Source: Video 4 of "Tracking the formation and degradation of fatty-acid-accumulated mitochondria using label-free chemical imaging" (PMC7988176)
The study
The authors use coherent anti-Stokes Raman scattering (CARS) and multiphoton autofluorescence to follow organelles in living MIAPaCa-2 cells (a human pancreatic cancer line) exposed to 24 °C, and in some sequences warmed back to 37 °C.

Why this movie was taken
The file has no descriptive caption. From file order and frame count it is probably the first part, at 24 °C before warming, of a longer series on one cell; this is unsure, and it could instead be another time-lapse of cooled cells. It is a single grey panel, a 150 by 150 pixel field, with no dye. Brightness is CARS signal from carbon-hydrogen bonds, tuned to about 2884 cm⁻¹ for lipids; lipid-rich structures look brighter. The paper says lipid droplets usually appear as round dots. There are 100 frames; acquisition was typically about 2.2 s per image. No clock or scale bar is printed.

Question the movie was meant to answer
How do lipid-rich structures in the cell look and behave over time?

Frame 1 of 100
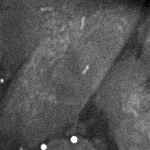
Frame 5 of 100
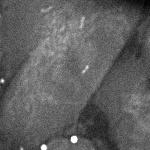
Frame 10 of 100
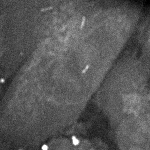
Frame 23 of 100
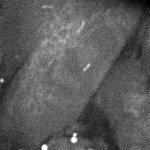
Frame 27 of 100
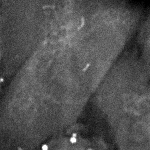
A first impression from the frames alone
Only a handful of rods stand out in a cell that should hold many mitochondria. Seen: only three strongly lipid-rich rods, smooth and slender, stand clear of a fine dim mottling, and no new equally bright rod appears through the movie. Established: cultured cancer cells normally contain many mitochondria. Inference: if the rods are mitochondria, they are an unusual, lipid-loaded or isolated subset, and the mottling may contain the ordinary network. If not, they could be another lipid-rich tubular body, linked droplets or, less likely, intracellular or surface microbes. The background does not explain the scarcity.

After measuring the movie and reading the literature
Few fat-bright rods among many ordinary mitochondria
In one chilled cancer cell only three, later four, fat-bright rods stand out from a dense, dimmer meshwork that probably holds the ordinary mitochondria; the source paper already reports that only a few mitochondria become fat-loaded in the cold.

What is untested comes first: this single cell carries no marker, spectrum or 3D stack, so the identity of its rods and the share of mitochondria they represent cannot be tested here.

A cultured cancer cell should hold many mitochondria, yet this one shows three striking lipid-bright rods. They are really there. Two of three stand well above the brightest surrounding texture, about 2-2.5-fold and 1.4-1.8-fold in averaged contrast; the third is no brighter than the best mottling but is isolated and slender. The two brightest were followed in every frame.

The rest of the cell is not empty. Averaging ten frames turns the mottling into a dense meshwork with nuclear rim and nucleoli. Independent frame halves agree at 0.94-0.98, against 0.66-0.80 in an imperfect comparison region. Single-frame noise hides most of it. CARS alone cannot separate mitochondria from ER, but in other cells the paper's MitoTracker and ATP-synthase images show many mitochondria that are not CARS-bright. So the inference that the mottling holds the ordinary network is well supported, not shown for this cell. The statement that no new equally bright rod appears needs narrowing: a fourth, about as bright as the faintest original, emerges near frames 91-100.

The source paper reports this. Figure 4A shows the same cell and rods, including the fourth at 220 s, and the Discussion says accumulation happens in only a few mitochondrial structures. Its spectra and NADH gating support a lipid-rich subset, though few labelled rods are shown. Other movies fit by eye: a few rods in a second cooled field, and dots later in this cell. Only two independent fields were seen and no never-cooled control.

Rod identity stays inferred. The upper rod flexes and re-straightens, favouring a soft tubular organelle, but the middle rod barely bends, so this argument covers one rod of three. The most interesting rival is a 2026 preprint in which cooling makes mammalian ER wrap into reversible solid-lipid rods, sometimes enclosing mitochondria. Rounding of the tracked rod in V5, mostly within seconds, could be melting, but mitochondrial rounding would look alike, and my integrated-signal measure was inconclusive. Those ER rods are stiff and distinct from mitochondrial markers, whereas the paper's examples carry MitoTracker or NADH signal. I give that rival about 12-15%; an ER marker during cooling would settle it.

Verdict: a sound observation, mostly right in interpretation, already published with the movie.

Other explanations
1. Cold-induced solid-lipid ER rods (about 15%). For: a 2026 preprint finds multilamellar ER rods at 21-24 °C in all six mammalian lines tested, mobile, lost within minutes of rewarming with release of vesicular structures, and sometimes enclosing mitochondria, which could mimic mitochondrial labelling. The middle rod here is straight in nearly all frames. Against: the upper rod curves and kinks, while those rods stay stiff; this counts for 1 of 3 rods only. Mitochondrial markers were distinct from ER rods, and NADH signal is not expected. MIAPaCa-2 was not tested.
2. Linked lipid droplets (about 5%). For: CH2 signal, occasional beaded look. Against: two rods move as units for 100 frames; paper spectra lie between droplets and dim mitochondria.
3. Microbes (about 3%). For: size, shape, isolation, a nearly unbending middle rod. Against: flexing of the upper rod and rounding on rewarming, antibiotic in medium, MitoTracker signal. No microbial test is reported in the passages read.
4. Optical effect alone (about 5%): ordinary mitochondria brightened by focus or axial tilt. Tilt may explain the peak at frames 12-13 (48 to 90), so brightness is partly orientation-dependent. Against: contrast differences persist over 100 frames. Not excluded without 3D data.

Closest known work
Nearest: PMC7988176 (opened; source). Same cell, rods and claim that only a few mitochondria are lipid-loaded. Left as new: only contrast numbers and split-frame evidence that the mottling is structure.
PMC13081923 (opened, large parts; 2026 preprint): cold-induced, reversible lipid rods in cultured mammalian cells. Same: temperature, rod shape, mobility, loss on rewarming. Differs: ER identity, stiffness, often cell-spanning length, fluorescence and EM rather than CARS, no MIAPaCa-2; the retrieved passages show no link to this CARS study.
PMC10700548 and PMC7797917 (not opened; titles and openings only): peridroplet mitochondria as a subpopulation in fat tissue; those adjoin droplets rather than appearing lipid-filled.

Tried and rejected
Noise as the origin of the mottling: rejected by split-frame correlation and averaging, though the comparison region was itself 0.66-0.80. Strict 'no new rod': rejected, a fourth appears around frames 91-100. Exact repeated frames: none, minimum frame-to-frame difference 9.4 grey levels. Bleaching: no steady decline in the sampled mean signal. First tracking script failed and was rerun. First fourth-rod region was contaminated by a bright droplet (10-19 noise units) and was redrawn. Signal conservation during rounding: inconclusive.

